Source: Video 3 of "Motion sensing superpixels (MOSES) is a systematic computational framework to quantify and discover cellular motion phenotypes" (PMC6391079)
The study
The authors divide each image into small regions (superpixels), move each region from frame to frame using optical flow, and join the positions into long tracks. They apply this mainly to sheets of human esophageal epithelial cells in culture, and also to published movies.

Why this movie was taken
It is a test of the tracking step on sparse single cells, using published cell tracking challenge movies. Top row: U373 cells, in grey images of outlined cells. Bottom row: MSC cells, bright on a dark background. Left panels: coloured masks of the cells present in the first frame, one colour per cell; the colours are identity labels, not stains. Middle panels: tracks annotated by hand. Right panels: MOSES tracks. MOSES used 1000 superpixels, keeping for each cell the track that moved farthest among those starting inside its mask. Only cells present in the first frame are compared; cells entering later and divisions are not handled explicitly. Each row has its own clock in hours; the frame interval is not stated. Scale bars 100 µm.

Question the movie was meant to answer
How do MOSES tracks of individual cells compare with tracks drawn by hand?

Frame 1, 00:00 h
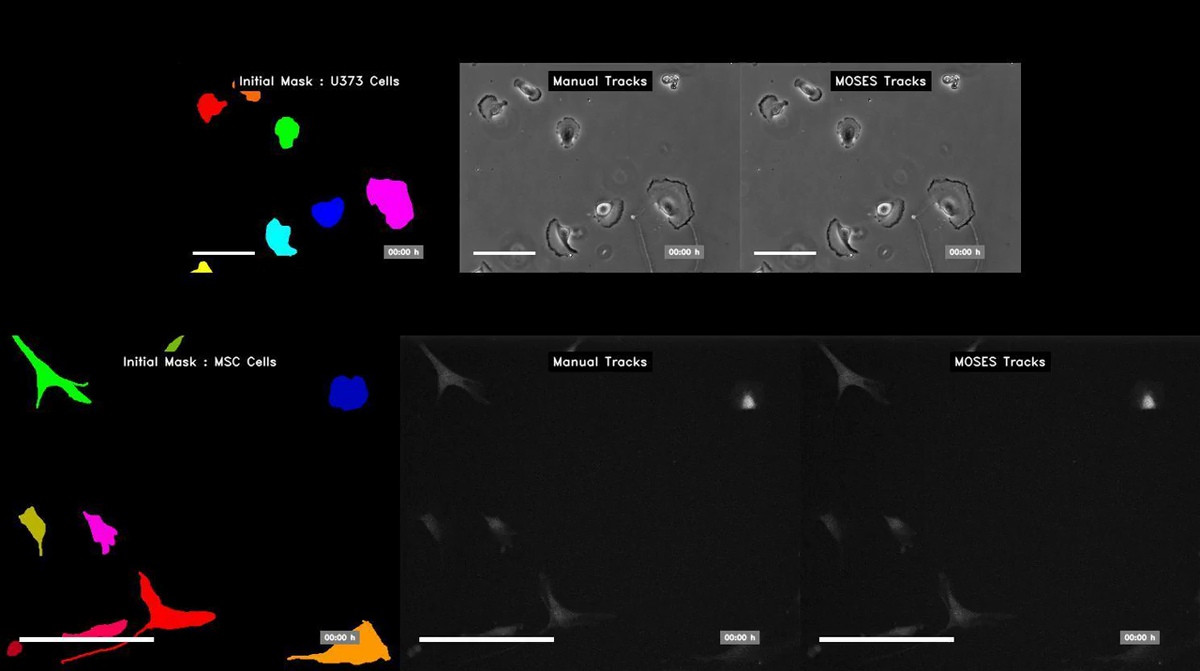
Two kinds of cell that crawl individually are spread sparsely on a surface, with few neighbours to steer or block them. In the source benchmark, U373 are human glioblastoma cells and MSC are rat mesenchymal stem cells with a cytoplasmic stain (PMC10333123). In crawling cells generally, actin polymerisation pushes a thin lamella forward, adhesions grip the substrate, and myosin contraction pulls the cell body and rear along. The movie asks whether one tracked region per cell can follow that displacement as well as a human can, even while the cell changes shape.

The U373 cells are already attached, and several are polarised: they spread broad, flat lamellae, crescent- or fan-shaped, around a thicker body that stands out by its refraction. The largest cell is already one-sided, with its body close to one edge and a wide lamella round the rest. The MSCs hold a different architecture: the larger ones draw a small body out into two or three long, tapering processes, which suggests adhesion and tension at several points. One MSC is compact and far brighter, probably rounded up and therefore thicker; weak attachment, impending division or dying could each explain that. Faint thin processes in the others may blur where the cell ends.

No tracks exist yet, so shape hints at polarity, but migration itself is still unmeasured.

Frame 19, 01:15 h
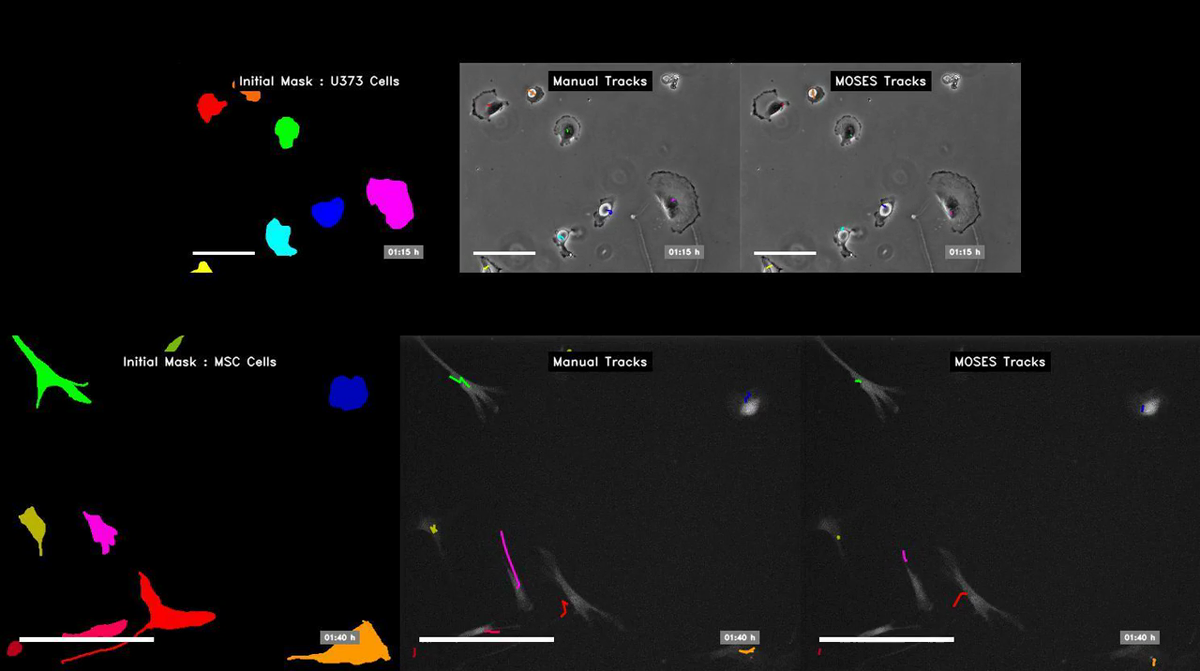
Over this interval the U373 cells mostly remodel in place, while one MSC migrates far. The largest U373 cell strengthens a polarity it already had: its lamella spreads into a larger fan with the body near the opposite edge, consistent with actin-driven protrusion biased to one side. Three others shrink. One cell's crescent lamella collapses into a ragged outline, another keeps only small protrusions, and the elongated cell near the top rounds into a bright ball by 00:45. Adhesion loss and contraction could explain this, and mitotic entry is possible for the rounded cell, though no division is seen.

The fastest MSC advances persistently, about 40 µm in 1:40 h by the manual track, with a narrow, elongated body. Its MOSES track soon stalls, probably because optical flow lost a faint, fast, reshaping cell. The three-pronged MSC becomes a spindle, perhaps by releasing one process. Its manual track lies off the visible body, so centre and body motion can differ. The compact MSC shifts only slightly.

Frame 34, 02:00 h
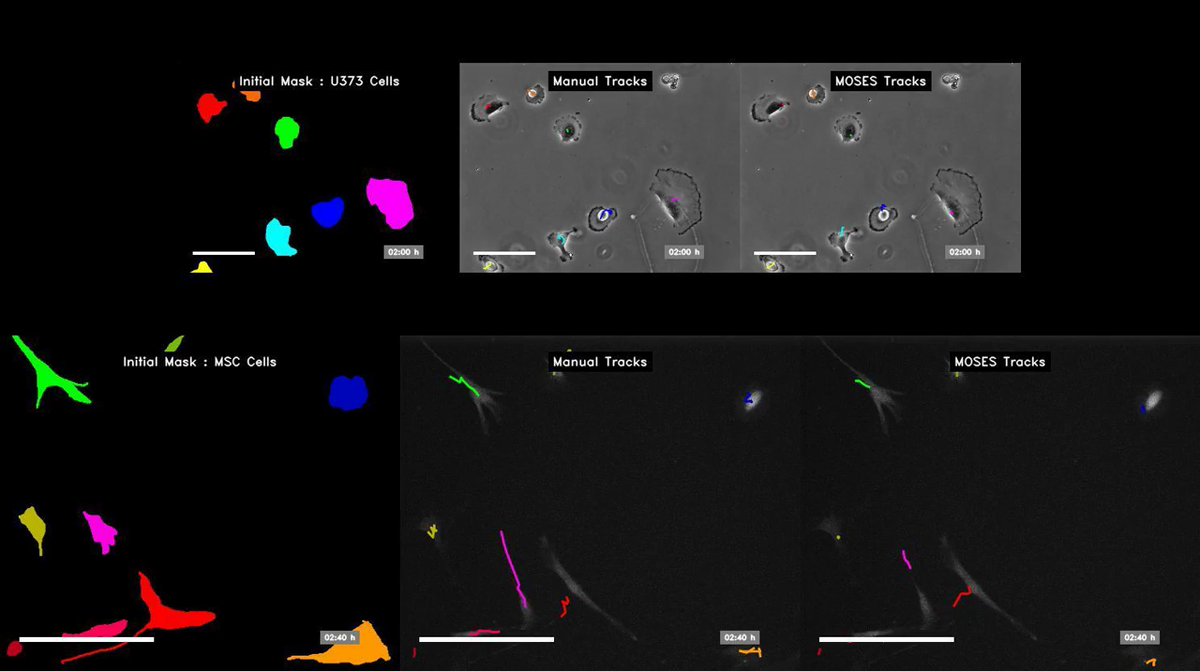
The U373 cells are now mostly rebuilding their edges, so some of the earlier shrinkage was temporary. The small round cell beside the giant one regains a thin lamella around its bright body within 45 min. Renewed actin protrusion and adhesion probably drive this, and it argues against lasting detachment. The largest cell settles into a broad fan with its body flattened along a straighter rear edge, a clear front-rear polarity, yet it barely travels. Polarisation therefore comes before, or without, much displacement.

The fast MSC keeps its heading but slows, adding roughly 15 µm in an hour. Its rear tapers into a thin tail behind a broader front, perhaps because rear adhesions resist release. The spindle MSC stretches longer, probably under tension between its ends. The MSC at the upper left creeps toward its splayed prongs, and both tracks agree on that direction. The compact MSC narrows into an oval, without visible division.

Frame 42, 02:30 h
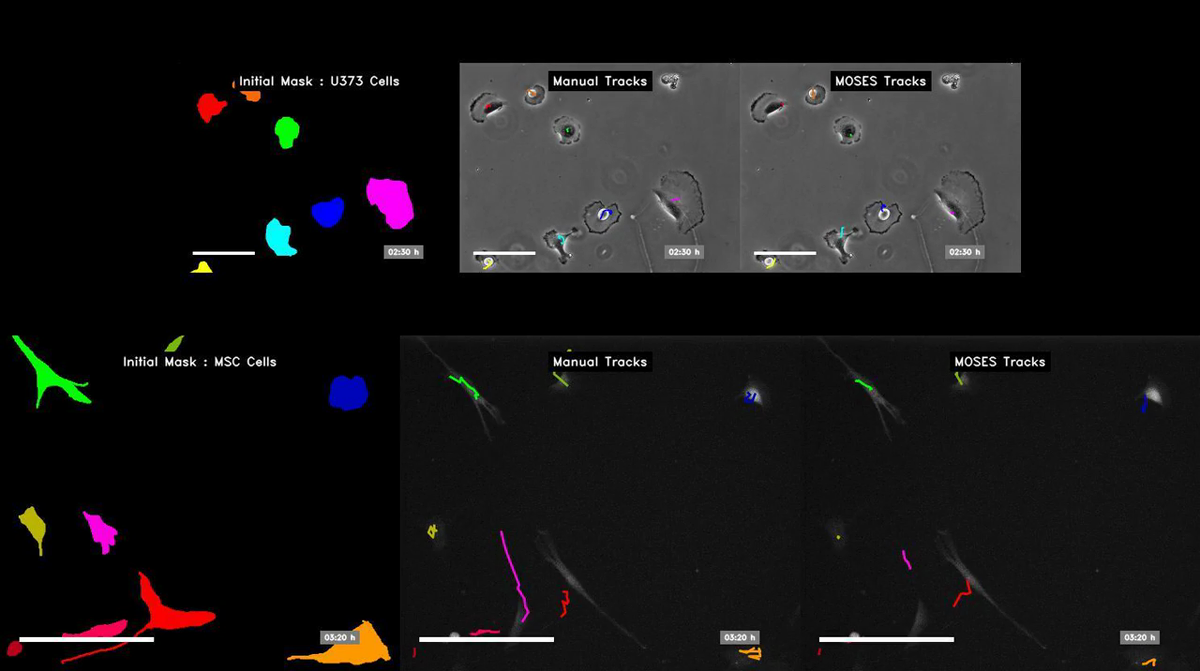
The U373 cell beside the giant one keeps respreading. Its lamella was lopsided at 02:00 h and 30 min later surrounds the bright body with a wide, scalloped rim. This supports renewed actin protrusion and adhesion, but with protrusion on all sides no direction wins, so the body hardly moves. The giant fan reshapes its leading edge, becoming more rounded, while its straight rear stays almost fixed.

Among the MSCs, the compact cell changes from an oval to a broader body with pointed corners. It is probably putting out new adhesive processes, which makes imminent division or detachment less likely. The fast MSC adds only about 10–15 µm in 40 min, and its manual track hooks sideways, so its persistence is weakening, perhaps as the front reorients. The spindle MSC stretches further at its thin lower end while its upper end broadens. The upper-left MSC draws its splayed prongs closer together, possibly by retracting a side process, with little net travel.

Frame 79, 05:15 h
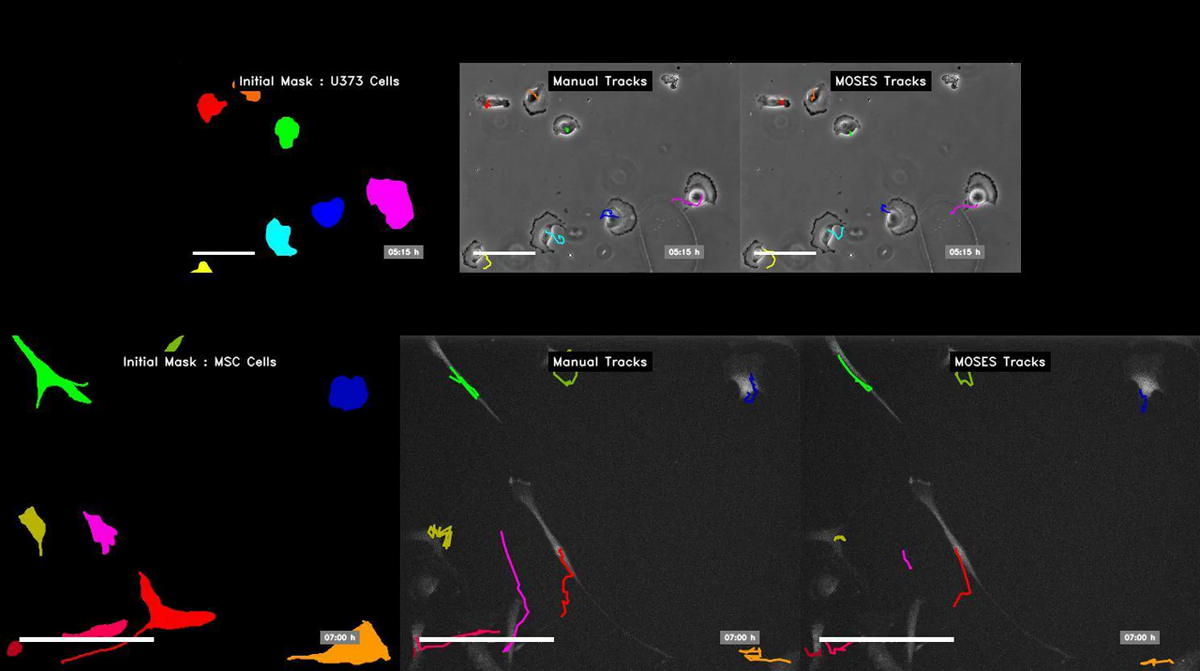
The giant U373 cell now turns polarity into travel. Its broad fan shrinks by 03:30 h, its body rounds up beside a narrow crescent lamella by 04:15 h, and by 05:15 h the crescent has widened around the front. The body moves some 40 µm toward that lamella, and both tracks agree. Release of the straight, nearly fixed rear probably freed it, with contraction pulling the body forward and actin protrusion rebuilding the front. Two neighbours also build one-sided lamellae, while the fan-shaped cell at upper left collapses into a narrow strip. The small round cell near the top respreads undivided, weakening mitosis as an explanation.

The spindle MSC advances its upper end about 40 µm, trailing a long, thin tail. The upper-left MSC merges its prongs into one process, which lengthens, then thins and shortens as the body shifts the opposite way: the earlier creep toward the prongs did not persist. The compact MSC spreads into a broad polygon, confirming adhesion. The fast MSC turns aside, moves about 30 µm more to the field's lower edge, then reverses, its tip back near its 03:20 h position by 07:00 h; its MOSES track has not followed. Another MSC crawls far along the lower edge, shifting between compact and spread shapes, and its MOSES track covers only part of that path.

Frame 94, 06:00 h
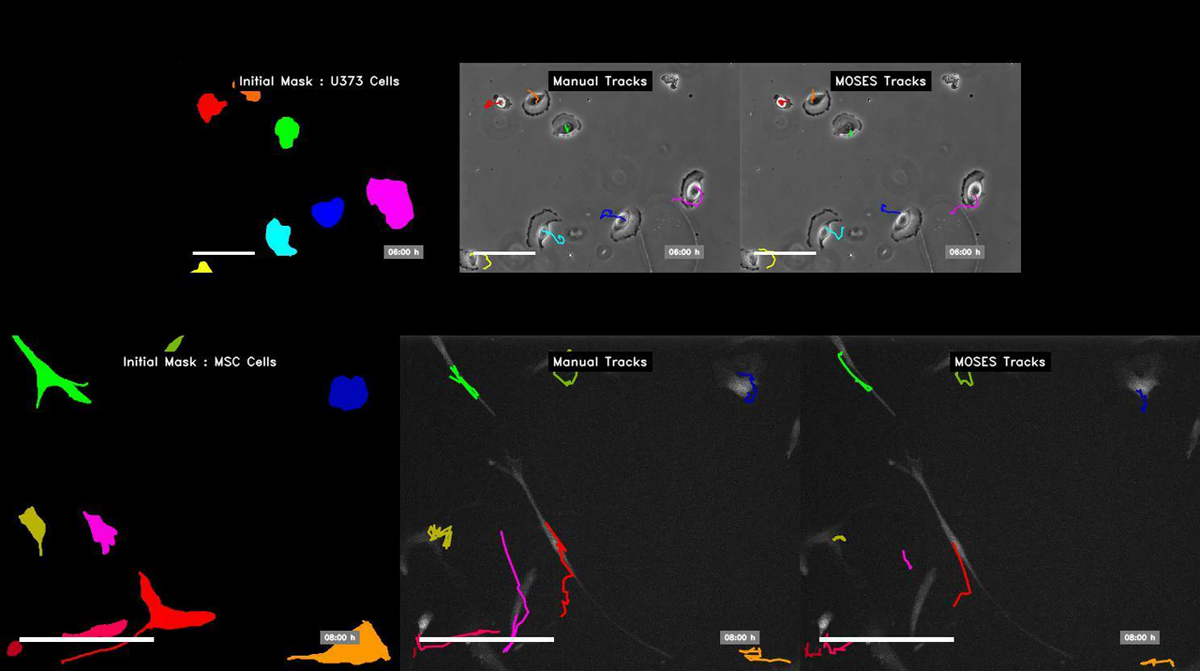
The U373 cells keep moving lamella-first, with one abrupt loss of spreading. The upper-left cell holds its narrow strip shape until 05:30 h, then becomes a compact bright ball by 05:45 h. Such speed suggests contraction with adhesion release; mitotic rounding is possible, but no division is seen. The cell beside the giant one now has a one-sided lamella, and its body shifts roughly 15–20 µm toward it; both tracks follow. The giant cell narrows and its lamella shrinks while the body stays nearly in place, so its travel pauses.

Over an hour, the spindle MSC splits its broad leading end into two prongs and advances it about 20 µm. Competing protrusions probably share the front while the thin tail still trails behind. The thick body moves far less than this front. The MOSES track stays on that body, whereas the manual track moves ahead of it along the shaft, so hand and flow tracks here mark different parts of one stretched cell. The fast MSC continues its reversal, its tip advancing about 25 µm. Near the lower left, the MSC that had crawled along the lower edge draws out into a thin spindle, then contracts into a bright, pear-shaped body. The compact MSC extends a faint, broad lamella.

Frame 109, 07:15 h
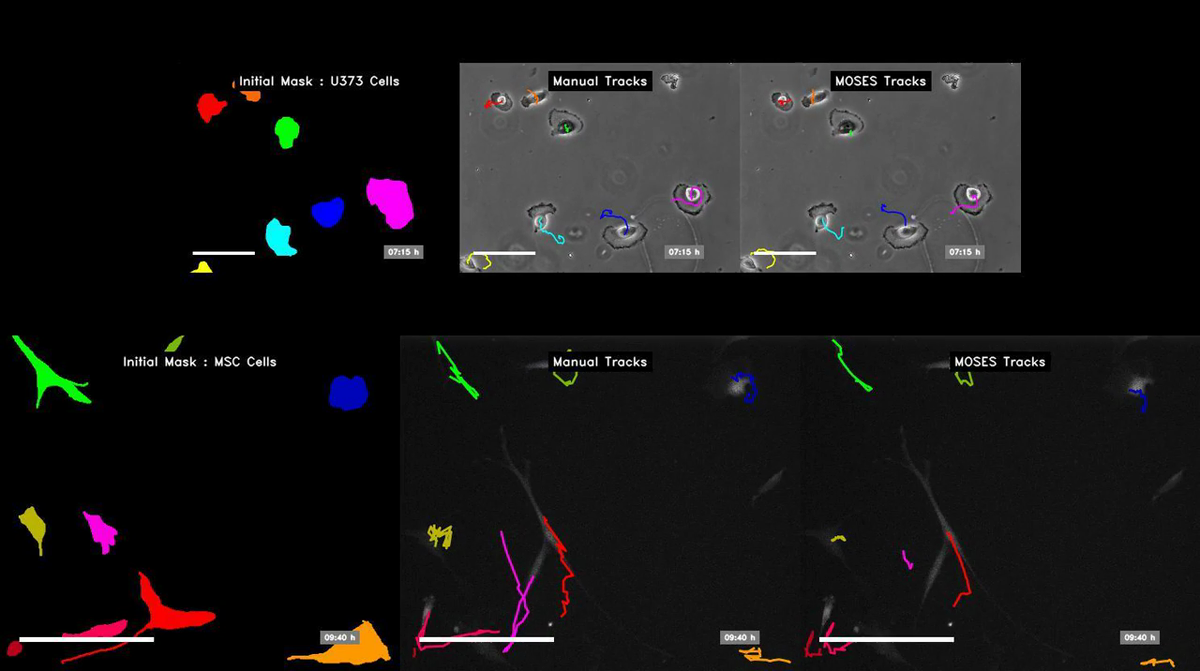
The U373 giant cell loses its front-rear polarity and then respreads. Its body rounds up inside a small outline by 06:15–06:30 h, and by 07:15 h a wide lamella surrounds it. Contraction probably preceded renewed actin protrusion on all sides, and the body hardly travels. The cell beside it instead swings its lamella to a new side and its body follows, so the front can reorient without full rounding. The rounded upper-left cell regains a thin rim undivided, which weakens mitosis as an explanation.

In the MSCs over 1:40 h, the spindle cell keeps its front divided: one prong lengthens by roughly 25 µm, the side prong thins but does not withdraw, and from about 09:00 h a third one buds beside them. Several protrusions therefore still seem to compete, with none winning outright. The fast MSC advances about 25–30 µm until its tip meets or overlaps the spindle's shaft. No recoil is visible yet, and its MOSES track stays stalled. The compact MSC condenses as its faint lamella withdraws. The upper-left MSC leaves the field, and a new MSC crawls in from the opposite edge.

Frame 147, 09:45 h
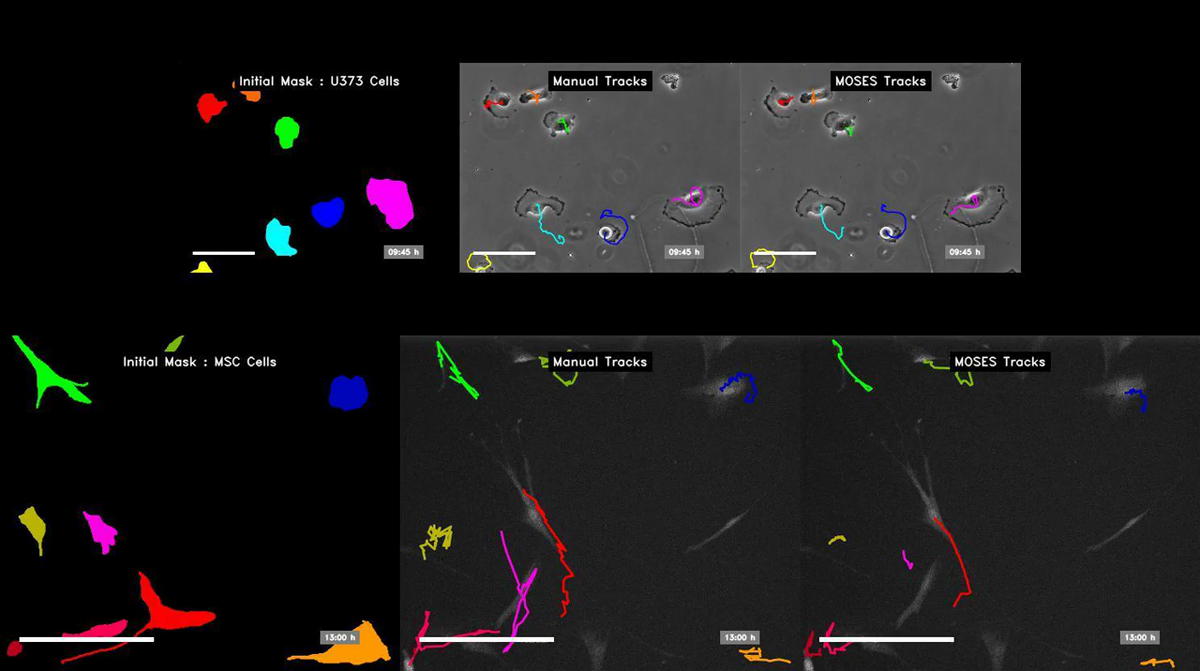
The U373 giant cell breaks the symmetry of its all-round spread. Its lamella becomes lopsided by 08:45 h and a broad crescent by 09:45 h, with the body against the opposite edge. Actin protrusion probably persists on one side while contraction holds the rear, yet the body barely travels. Its neighbour collapses most of its lamella between 08:15 and 08:45 h and becomes a bright, round body, so reorientation did not secure lasting spreading; no division is seen. The cell beyond it widens its front and keeps advancing; both tracks follow.

Over 3:20 h on their own clock, the spindle MSC lengthens its new third prong while the others persist, and its body advances about 20 µm: a divided front does not stop it travelling. The fast MSC stays in contact until about 11:40 h, then separates, drawing its body back. Contact inhibition of locomotion could explain this, but the spindle's own advance also opens the gap. The compact MSC extends its edge about 20 µm to one side while its bright centre shifts about half as far, which its MOSES track largely misses. The newly arrived MSC stretches into a long spindle.

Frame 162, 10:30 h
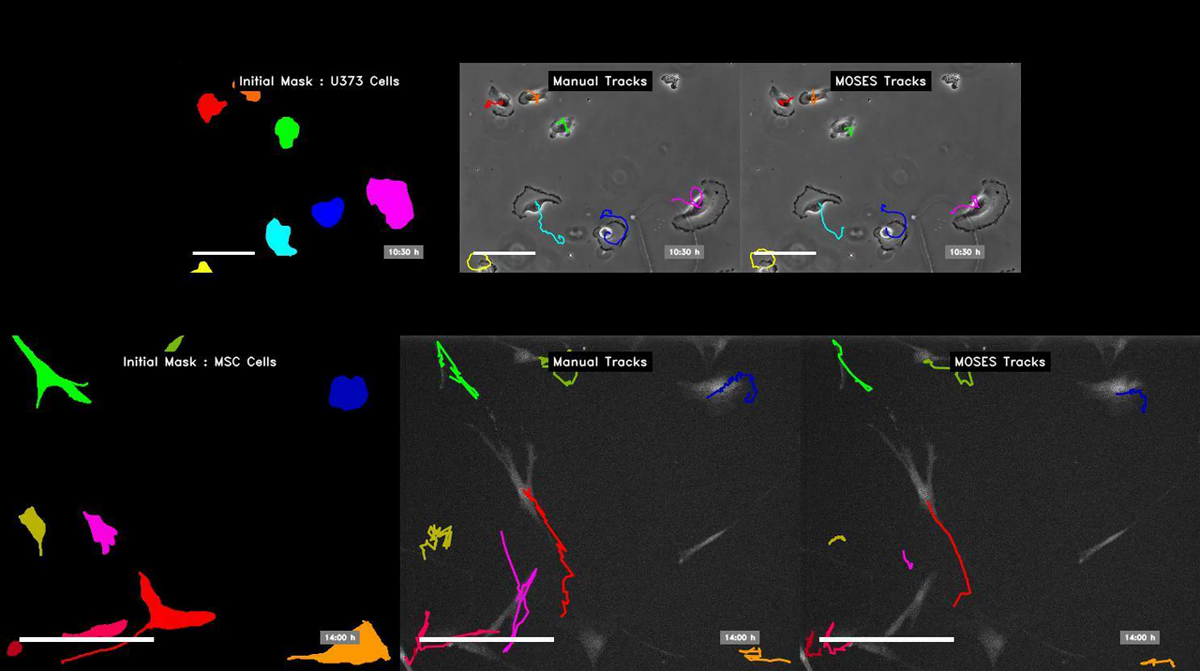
The giant U373 cell sharpens its polarity without yet travelling. Its lamella bends into a long crescent around the body, and its rear edge turns concave by 10:15 h, as if contraction were pulling in the rear while actin-driven protrusion held the front. The neighbour that had collapsed regains a thin rim around its round body, still undivided, so its rounding was again reversible. The cell beyond draws its wide front into a compact fan with a short tail, probably as rear adhesions lag behind.

Over 1:00 h on their own clock, the forked spindle MSC advances its body roughly 15 µm. One prong lengthens as the other shortens and thickens, again consistent with competing protrusions, and its tail draws in. The fast MSC backs farther away, which supports active withdrawal beyond the spindle's own advance. The compact MSC broadens and shifts about 10 µm; this time MOSES follows part of that movement. The newcomer slides slightly along its axis, probably releasing its thin trailing end.

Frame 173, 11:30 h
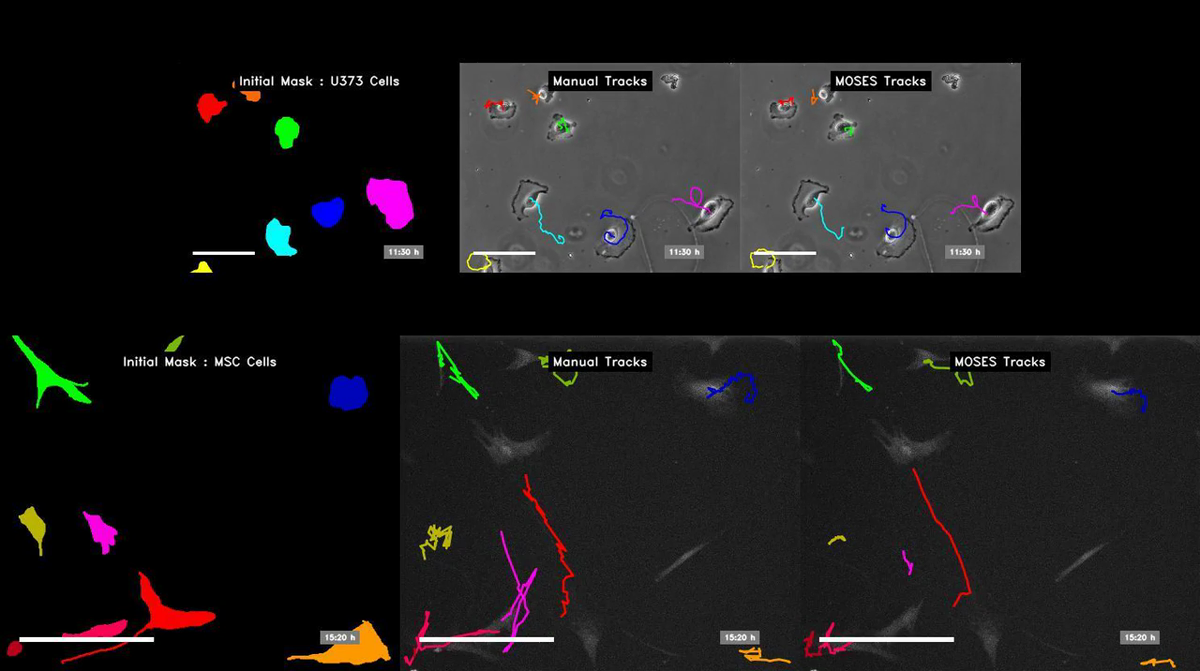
The giant U373 cell now converts its polarity into travel. Its long crescent narrows as the body moves about 20 µm toward the lamella, and both tracks follow. Contraction and rear release probably outpace new actin protrusion, so the cell advances while losing spread area. Its round neighbour first spreads on all sides by 11:00 h, then becomes one-sided by 11:30 h, with its body near the opposite edge: polarity breaks symmetry again before much displacement. Near the top, one elongated cell abruptly becomes a compact ball after 11:15 h, without visible division.

Over 1:20 h on their own clock, the forked spindle MSC draws in its tail and moves its body about 30 µm forward. It shortens and spreads sideways into a winged shape, consistent with rear release and protrusion on two sides. Both tracks follow but end behind the visible body. The fast MSC retreats farther and broadens. The newcomer extends a thin process, then slides roughly 20 µm that way, so here the thin end leads rather than trails.

